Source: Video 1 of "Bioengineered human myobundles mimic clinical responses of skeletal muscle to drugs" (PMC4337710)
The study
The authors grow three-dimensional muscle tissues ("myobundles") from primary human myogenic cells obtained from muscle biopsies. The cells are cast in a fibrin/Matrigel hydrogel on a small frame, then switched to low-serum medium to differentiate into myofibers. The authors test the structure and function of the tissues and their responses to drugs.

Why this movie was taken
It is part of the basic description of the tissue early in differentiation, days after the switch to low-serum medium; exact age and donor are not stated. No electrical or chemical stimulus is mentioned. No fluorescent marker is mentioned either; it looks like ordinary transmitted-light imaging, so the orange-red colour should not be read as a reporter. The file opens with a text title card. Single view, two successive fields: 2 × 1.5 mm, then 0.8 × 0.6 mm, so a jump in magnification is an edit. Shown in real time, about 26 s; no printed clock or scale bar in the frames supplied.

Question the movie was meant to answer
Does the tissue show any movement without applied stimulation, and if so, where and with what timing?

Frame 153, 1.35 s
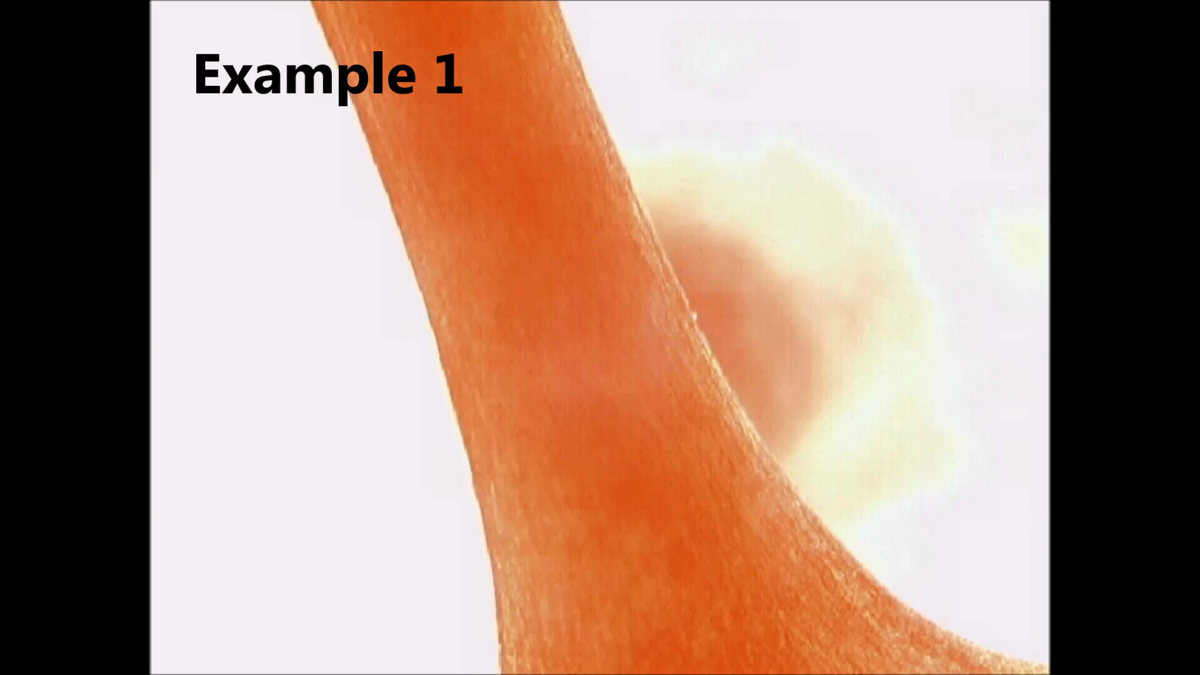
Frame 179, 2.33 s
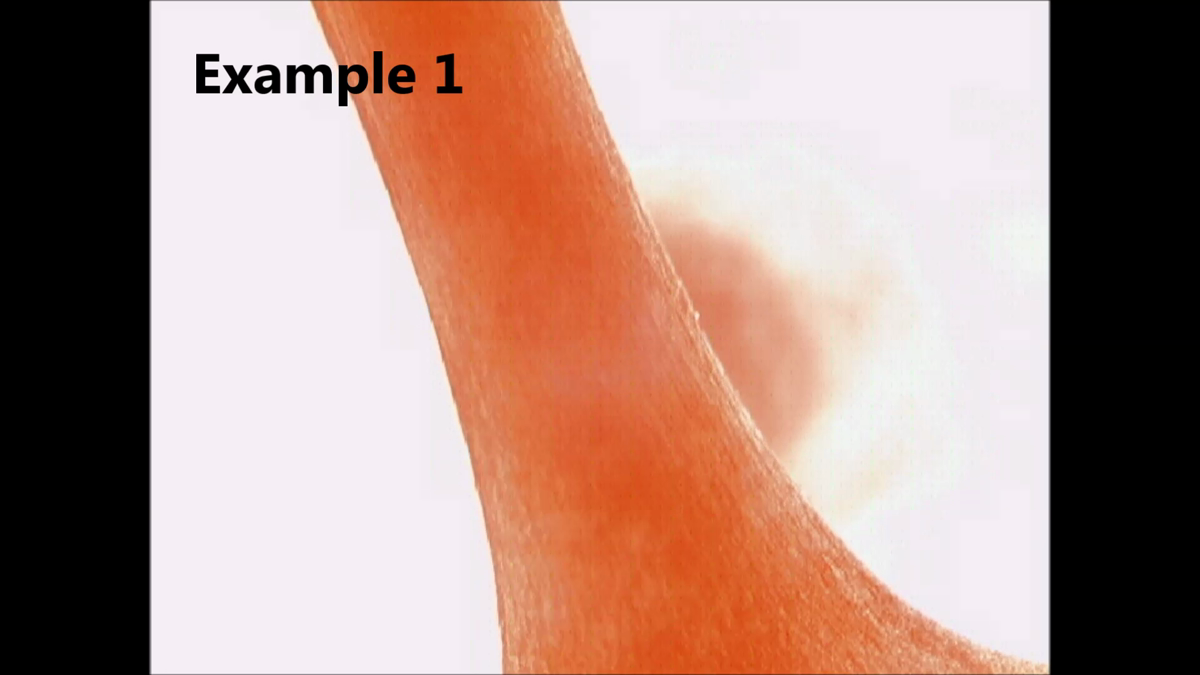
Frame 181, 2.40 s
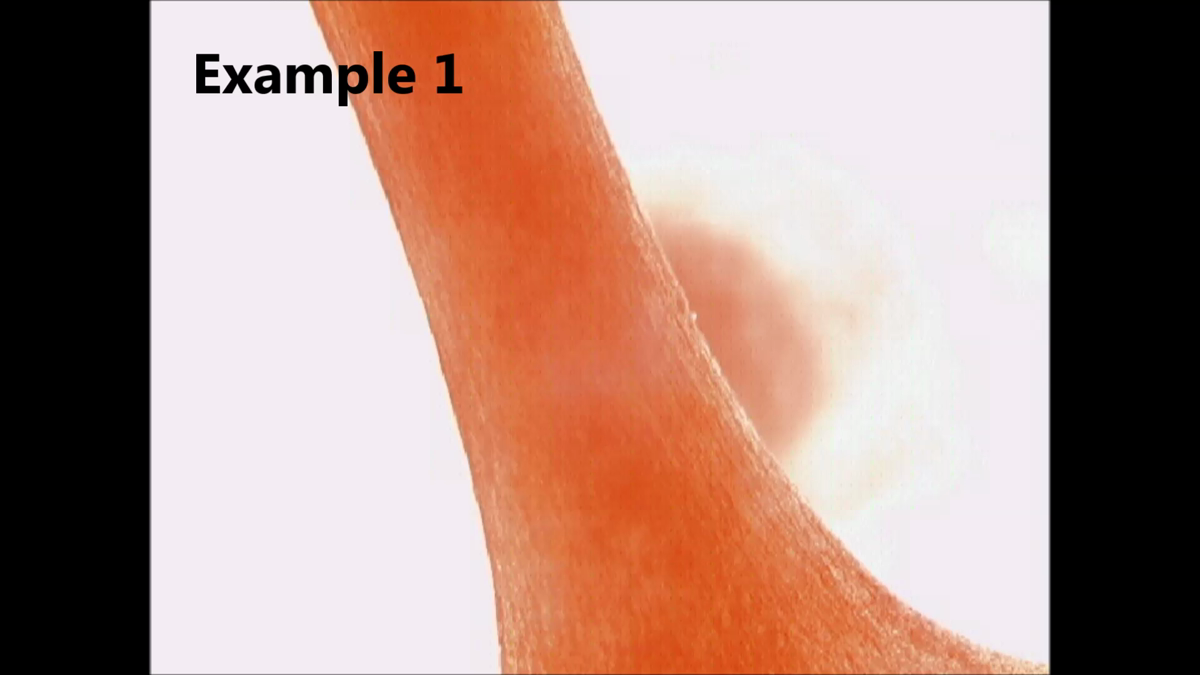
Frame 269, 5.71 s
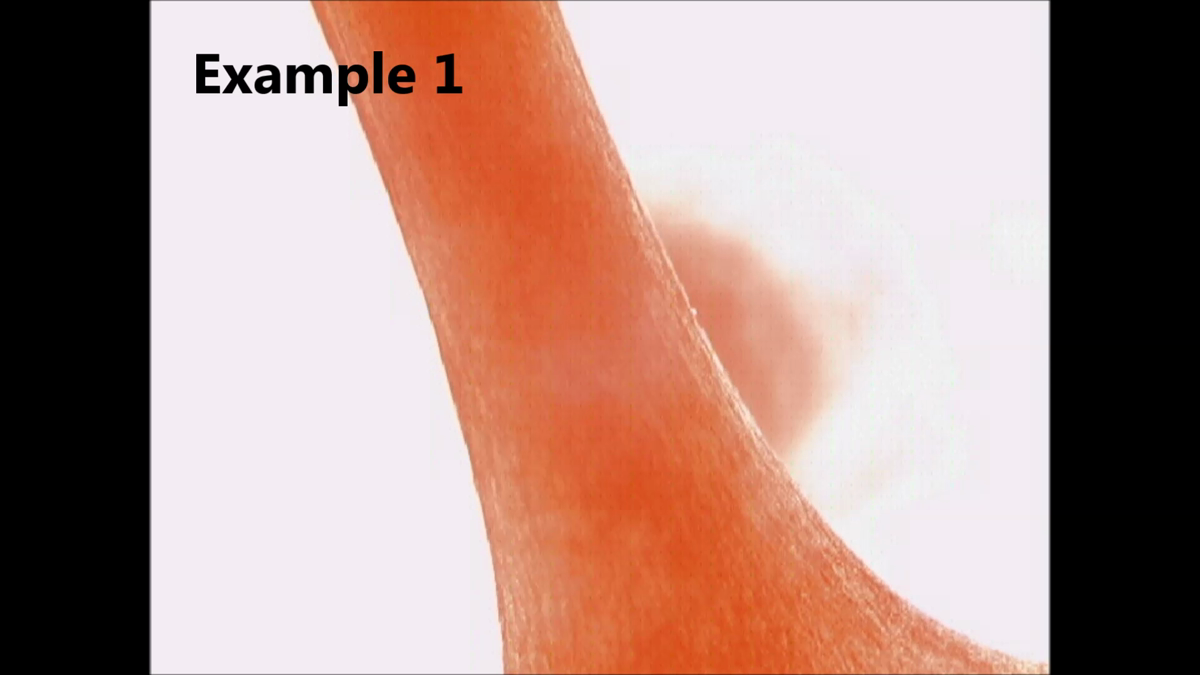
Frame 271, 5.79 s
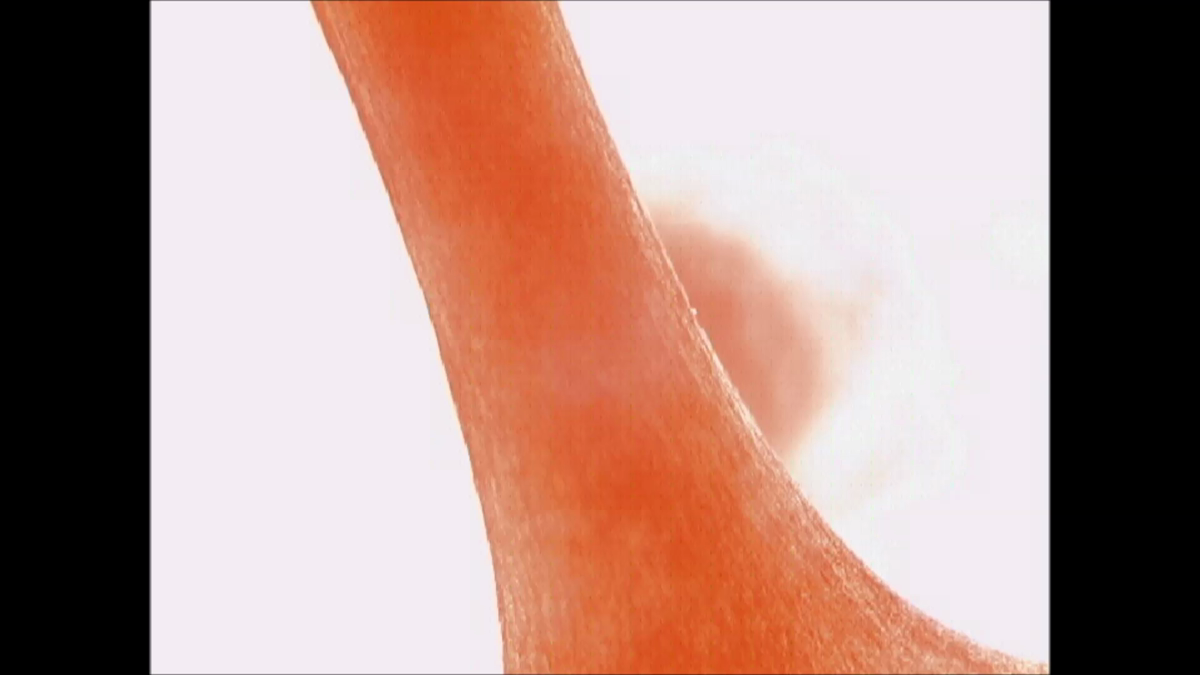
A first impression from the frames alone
Both cords share almost the same mean period, about 0.50 s, and timing errors do not accumulate. The peak times in the notes give about 14 intervals from 1.45 to 8.5 s in Example 1 and 17 intervals from 9.55 to 18.1 s in Example 2. Both average close to 0.50 s. Most Example 2 peaks fall within about 0.07 s of one regular series. When a beat is late (about 4.05 s in Example 1, 13.7 s in Example 2), the next comes early enough to rejoin the series. A pacemaker that restarts after each discharge would usually carry a late beat forward. Non-accumulating errors instead suggest a steady clock with variable delay or force build-up, such as an internal oscillator driving variable groups of myotubes. Undescribed external pacing at 2 Hz would look the same. Two views of one tissue, or two tissues from one culture, could also share a rate. Peak times are good only to about 0.05-0.08 s, so this is a lead, not proof.

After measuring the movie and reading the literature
Lab-grown muscle beats show no steady clock
Two clips of lab-grown human muscle twitch at nearly the same rate, but when each twitch is timed by its sharp start neither supports a strictly steady hidden clock, and in the better-timed clip early and late beats are carried forward.

The movie shows young, nerve-free human muscle bundles twitching unprompted. The first reader saw two bundles beating at the same rate, with late beats made up afterwards, and suggested a steady hidden clock. The shared rate holds; the steady clock does not.

First, the limits. Only 13, 17 and 9 intervals exist, from three clips, at every second frame. Allowing a clock to drift smoothly removes the distinction in Example 1 and leaves the third clip borderline; only Example 2 still argues against it. Mechanism cannot be tested from these files.

I tracked tissue edges and texture and removed held frames. Example 1 averages 13.1 frames per beat and Example 2 13.4, indistinguishable. The supplied clock makes this 0.49-0.50 s. But Video 2, labelled 1 Hz, beats every 30 frames, and Video 1's title fades at the same frame numbers. At 30 frames per second the rates are 2.29 and 2.23 Hz, so the round '2 Hz' disappears.

Peaks are poor time markers, because contractions have flat tops and frames are held. One of the two cited late beats is such a plateau, with an upstroke on time; the other is real. Simulated beats passed through the same sampling show that peaks manufacture compensation even where none exists, while upstrokes separate the models.

With upstrokes, a strict clock is rejected in 3 of 3 traces of Example 2, 3 of 4 of Example 1 and 3 of 3 of the third clip, and retained in 2 of 2 electrically paced trains. The exception is an Example 1 band that missed a weak beat. Example 2 also rejects a smoothly drifting clock in 3 of 3 traces, although its variance flattens after three beats, so it is not a pure random walk. Interval scatter alone is no guide: paced Video 3 scatters as much as Example 2.

The third clip runs slower, 17.3 frames, and quickens. Its twitches are also broader, so different playback speed is possible. Spontaneous calcium in Video 3 is irregular.

The simplest account is ordinary muscle-generated twitching whose timing wanders. Equal rates in two clips may reflect shared conditions, one frame, or chance.

The paper reports spontaneous contraction, with no rate or timing found in the text passages, figures or supplements opened. Aneural rat myotubes and human stem-cell bundles are known to be spontaneously active; nerve-driven human myotubes beat near 1.2 Hz. What remains new is a small description, not a finding.

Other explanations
1. Strict internal clock plus variable delay (first reader). Against: rejected in 9 of 10 traces. For: Example 2 is regular (CV 0.06), and one Example 1 band does not reject it. About 5%.
2. Clock with slow rate drift plus small jitter. For: fits Example 1 as well as the accumulating model in 4 of 4 bands, and the third clip nearly so, which speeds up steadily (r=-0.84). Against: rejected in 3 of 3 Example 2 traces. About 15%.
3. Undescribed pacing at 2 Hz. Against: rate is 2.2-2.3 Hz at 30 fps; strict clock rejected while both paced trains pass; caption says spontaneous. Note that interval scatter alone does not exclude it, because Video 3's paced scatter (0.80 frame) matches Example 2's. Under 3%.
4. Same tissue or same frame in both examples. For: two bundles fit one frame. The paper does not say. Could explain the equal rate; about 35%, not exclusive of the above.
5. Third clip's slower rate reflects playback. Its period is 1.3 times longer but its twitch is 1.36 times wider, so this cannot be excluded and the clip is not proof that rates differ.
6. Timing artefact from held frames and flat peaks. Supported; accounts for the Example 2 late beat and probably much of the compensation.

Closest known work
Nearest: PMC4337710 (source, opened): same movie, spontaneous contraction reported without timing. Left as new: only the measured rates (2.29 and 2.23 Hz) and the wandering of beat times in three short clips, a small description rather than a finding.
PMC5095645 (opened, passages): aneural rat myotubes fire spontaneous, often synchronised bursts; depolarisation raised and hyperpolarisation lowered the frequency of subthreshold potentials. Same kind of activity; 2D rat cells, no clock-versus-accumulation test in the passages read.
PMC5760720 (opened, passages): human stem-cell-derived bundles contract spontaneously after 10-14 days; no rate in the passages read.
PMC7599749 (opened, passages): about 1.2 Hz in human myotubes co-cultured with rat spinal cord, none in aneural cultures; nerve-driven.
PMC4672046 (opened, passages): spontaneously contracting human stem-cell myotubes; timing not analysed in the passages read.
Dennis and Kosnik 2000 is cited by the source; not opened.

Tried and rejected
Cross-correlation of upper Example 1 locked onto the 'Example 1' text; its edge was tracked instead. Peak times rejected as biased by held frames and flat tops. Frames before 365 of Example 2 dropped for start-of-clip drift. Looped footage not found. First registration run failed. My earlier statement that paced trains are always tighter than the spontaneous ones was wrong for Video 3 and is withdrawn. Searches found no interval-statistics study of engineered human muscle; a limited search.

